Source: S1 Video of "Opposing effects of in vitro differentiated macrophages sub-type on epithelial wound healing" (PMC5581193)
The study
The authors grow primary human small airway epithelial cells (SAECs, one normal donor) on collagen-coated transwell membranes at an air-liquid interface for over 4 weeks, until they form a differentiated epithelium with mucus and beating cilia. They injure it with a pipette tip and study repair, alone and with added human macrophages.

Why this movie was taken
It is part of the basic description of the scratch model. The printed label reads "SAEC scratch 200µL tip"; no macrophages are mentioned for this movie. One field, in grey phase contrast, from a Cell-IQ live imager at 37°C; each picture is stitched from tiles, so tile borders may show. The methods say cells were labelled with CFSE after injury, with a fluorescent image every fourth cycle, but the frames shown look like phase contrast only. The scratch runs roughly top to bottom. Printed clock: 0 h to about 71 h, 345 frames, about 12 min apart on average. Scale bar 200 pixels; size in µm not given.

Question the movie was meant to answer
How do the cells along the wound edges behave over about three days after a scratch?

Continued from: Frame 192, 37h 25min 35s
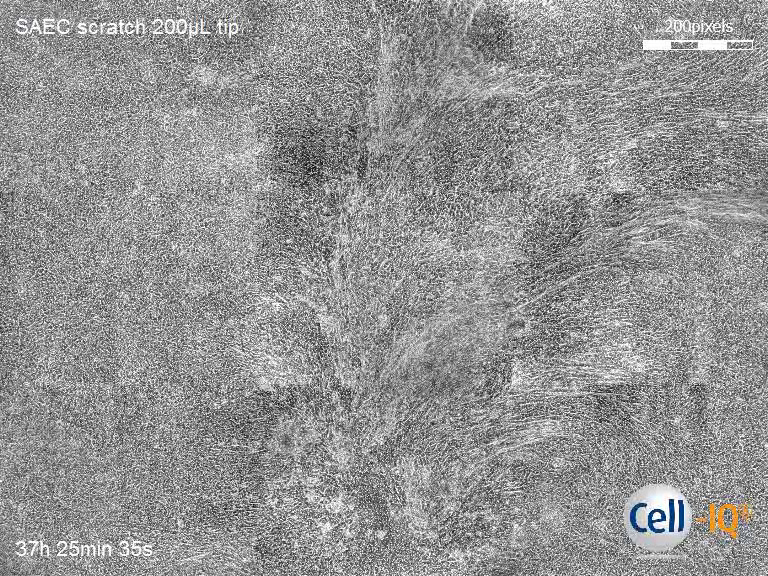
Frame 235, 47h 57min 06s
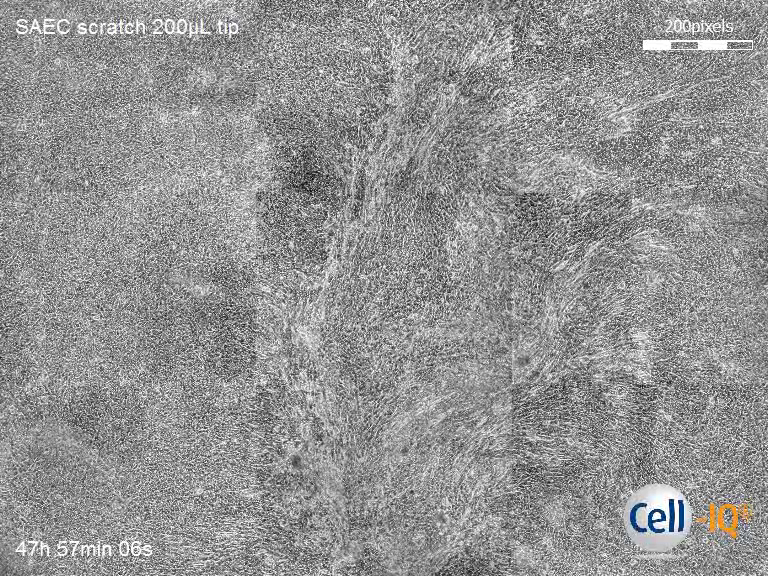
The epithelium finishes covering the visible wound, but its cells keep moving, now mainly along the wound. The last patch of floor pattern, in the lower opening, disappears by about 40 h, and by 43 to 44 h streaked tissue reaches the seam along its length. Contact there probably limits forward crawling, but new junctions and restored barrier function cannot be seen.

Instead of freezing, the middle of the right sheet streams down the wound by about 30% of the original gap width in these ten hours, while its inward movement fades. The rear dark body moves the same way more slowly, and bodies at the edge of the left sheet are dragged along a little; the deep left sheet stays still, so this is tissue flow and not shared drift. At mid-height the seam bows further left, while its upper part tilts right. Cells blocked by the opposing sheet are probably crawling, or being pushed, along the only direction left to them.

Deep in the upper right sheet, movement toward the wound dies down and the long streaks fade from about 44 h. The moving middle looks finer and less aligned, so cells there may be repacking as they flow, perhaps helped by division. Streaks remain strong at lower right, the last region to close.

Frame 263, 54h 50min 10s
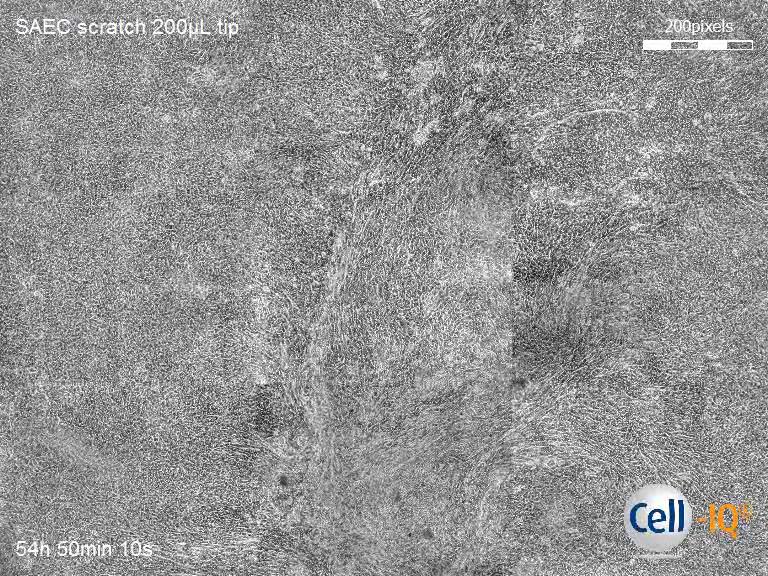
The closed epithelium is still flowing: the middle of the right sheet keeps streaming down the old wound, covering nearly a fifth of the original gap width in these seven hours. The deep left sheet is motionless and tissue far behind the upper right seam has almost stopped, so the movement is confined to a broad stream beside the seam. The fine, weakly aligned texture in this stream spreads toward the seam, whose coarse upper streaks stay distinct until about 53 h and are fainter by 55 h. Cells are probably rearranging as contacts mature, without yet being held in place. Division could contribute, but neither it nor junctions can be resolved, and fading streaks could partly reflect phase focus.

Lower down, the right sheet still seems to push. The seam shifts slightly left, and the dark body in the left tissue beside it is displaced down the wound and away from the seam. The formerly stalled body also moves down. In other epithelia, a denser sheet displaces a less dense one after they collide (PMC9276766), and a density difference may act here, although it cannot be measured. Streaks weaken in the right sheet at mid-height but persist at lower right.

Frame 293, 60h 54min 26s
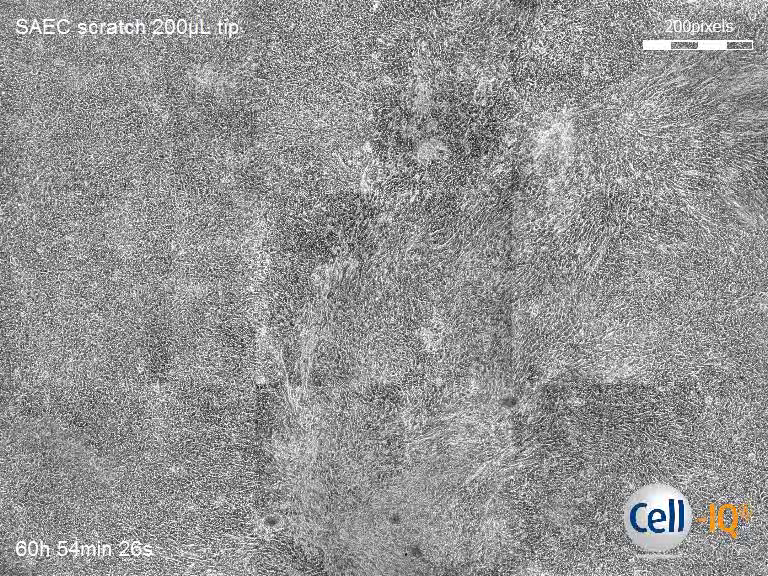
The closed epithelium is reorganising its flow: the stream down the old wound weakens, while distant tissue realigns and starts to move the other way. The middle still moves down the wound, more slowly than before, carrying pale patches and dark bodies by differing amounts. From about 58 h, tissue farther back in the right sheet at mid-height begins to move up the wound. With the deep left sheet still, this is a real reversal within the tissue.

Far behind the upper right seam, streaks appear by about 56.5 h and spread into a fan pointing inward. The pale arc ahead of them breaks up, and a bright patch forms near its inner end. Deep tissue moves slowly inward toward this patch while tissue below moves up toward it, so the two flows converge and the patch is probably where cells are folding or compacting.

The upper seam's coarse streaks grow fainter until the sheets are hard to tell apart, and the swirl in the right sheet at mid-height fades by about 59 to 60 h. Lower right streaks also weaken. Cells there are probably losing tension and repacking, although phase shading contributes to the contrast. The lower seam still shifts left. Division cannot be resolved.

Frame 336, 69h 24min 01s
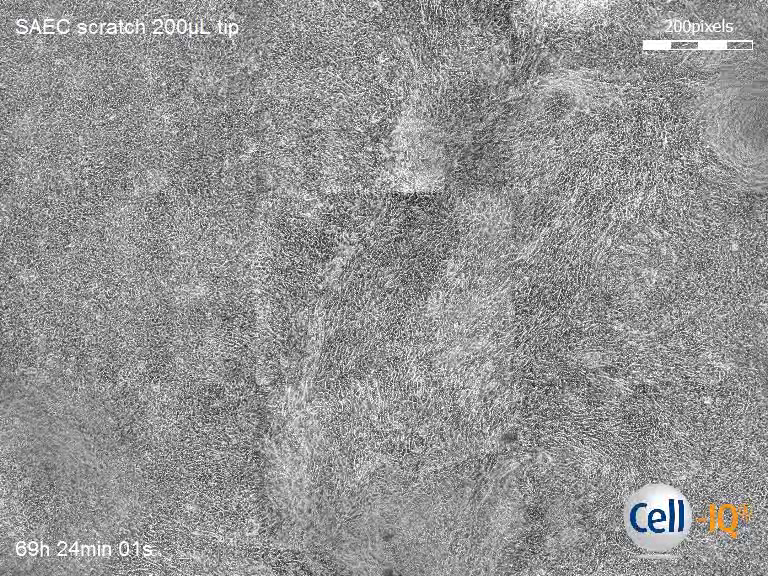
The closed epithelium reverses much of its flow. From about 61 h the right sheet behind the seam streams up the old wound, nearly as fast as it had streamed down, and from about 64 h the middle nearer the seam joins it. From then on, deep upper right tissue also moves outward, away from the wound. Tissue at the upper seam and the carried dark bodies lower down continue down the wound, so neighbouring regions shear past one another. The deep left sheet stays still, which excludes shared drift.

The inward-pointing fan far behind the upper right seam loosens from about 63 h. By 65 h concentric streaks form a whorl beside it, which then moves toward the edge of the field with the outward flow. The compact patch at the fan's inner end stretches into a thin arched ridge, while finer, short oblique streaks replace the long ones. Together the opposed flows make a large, slow turning movement, as swirls do in other confluent epithelia (PMC7075903). Release of compacted tissue, active crawling in a new direction or both could drive it. Rotation inside the whorl is not resolved.

The lower seam straightens and fades, but remains traceable. Faint arcs strengthen deep in the lower left sheet without measurable displacement. Blocky contrast is tile shading, and neither divisions nor restored barrier function can be judged.

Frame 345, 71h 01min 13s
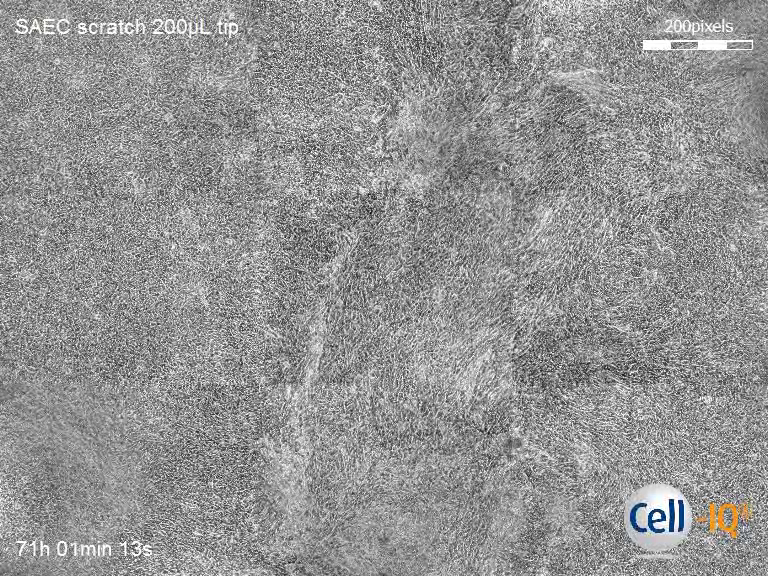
The closed epithelium keeps moving to the last frame, with no reopening. The right sheet and the middle still stream up the old wound, and the deep upper right tissue still moves outward, with no sign of slowing. The whorl far behind the upper right seam is carried along with this tissue and is leaving the field, so its concentric streaks are lost from view rather than seen to dissolve. The arched ridge beside it flattens into a short, straighter streak, as if cells there were shifting and the fold or compacted tissue relaxing. Two recording gaps of about 40 minutes fall in this interval, but the whorl's displacement continues the trend of the preceding hours.

The lower seam reappears as a narrow, distinct line, so its earlier fading was at least partly optical; the two sheets still differ in height, packing or alignment where they meet. Short oblique streaks persist in the right sheet, and the formerly stalled body creeps slightly farther down the wound.

Over three days, the edges closed the gap by uneven, cohesive migration, right-led above and shared between the sheets below. Prolonged tissue flow followed, first down the old wound and then largely back up. Proliferation and restored barrier function remain untested here.

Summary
The differentiated airway epithelium repairs its breach as a connected sheet: edge cells gain a free side, spread and crawl over collagen, while junctions probably pass their pull to followers. At 0 h both sheets ended abruptly at bare floor. The left margin and the upper right margin began to creep in within the first 4 h, while the rest of the right margin stayed still for about 7 h, and its lowest part for about 14 h. From 7 to 8 h the upper right sheet led, with aligned, moving tissue many rows back. A stretch beside a dark body stalled until about 20 h and was then absorbed as neighbouring fronts merged. The upper left margin stopped at about 12 h, but the lower left kept advancing. The sheets met above by about 24 h and closed downward, leaving no traceable floor by about 40 h. Differentiated bronchial cells scratched with a similar tip covered about 15% of the wound at 8 h and 35% at 16 h, with closure complete within 48 h (PMC6145058). Afterwards the tissue did not rest: the right sheet streamed down the old wound until about 60 h, then much of it streamed back up and, deep in the upper right, away from the wound. The deep left sheet stayed still. Cell divisions, new junctions and restored barrier function could not be seen.

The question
The wound edges behave as cohesive, unequal fronts. They remodel, advance with continuous borders and no cells seen breaking away, meet, and keep flowing. The right sheet covers about four fifths of the upper gap, about 60% of the lower gap and about half at the lowest part, where the left sheet led for most of the time. After contact it pushes the lower seam back, so that at 71 h it lies near the original left margin. The movie answers this clearly for tissue-scale behaviour: 0 h and 8 h show the start, 19 h the uneven advance, 37 h the downward closure, 54 h the downward stream and 69 h its reversal. It answers only partly at cell level, because lamellipodia, leader cells, divisions and cell types are unresolved. Closure time is good to about an hour, and one field cannot show how typical the asymmetry is.

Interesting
1. Alignment and actual movement reach far behind the right edge (8 to 37 h), with tissue at the field's edge travelling at more than half the front's speed by 19 h. Tension through junctions or active follower crawling could explain it. I am confident of the movement, less so of the cause. Traction force microscopy on a compliant collagen substrate, single-cell tracking with sparse labels, and laser cuts or E-cadherin blocking could separate these.

2. One stretch stalled beside a dark body for about 20 h, then yielded without visible purse-string closure, and the lower right margin started hours after the left. Debris, lost or altered collagen, or damaged cells may have held them. In the study's 10 µL tip scratch, posted to show the influence of the collagen coating, the edge facing a smooth strip also stayed still while the other advanced. The delays are clear; their cause is a guess. Placing inert beads or ablating collagen locally, with actin and viability imaging, would test this.

3. After closure the right sheet flowed for about 30 h and reversed direction near 60 h, with a whorl that appeared around 65 h and was carried outward. The still left sheet excludes drift. Residual stress, a density difference between the sheets, or delayed return to a jammed state could drive it; in other epithelia, denser sheets displace less dense ones after collision (PMC9276766). Nuclear tracking against fixed membrane marks, with resistance measurements and EdU labelling, could compare flow, barrier recovery and proliferation.

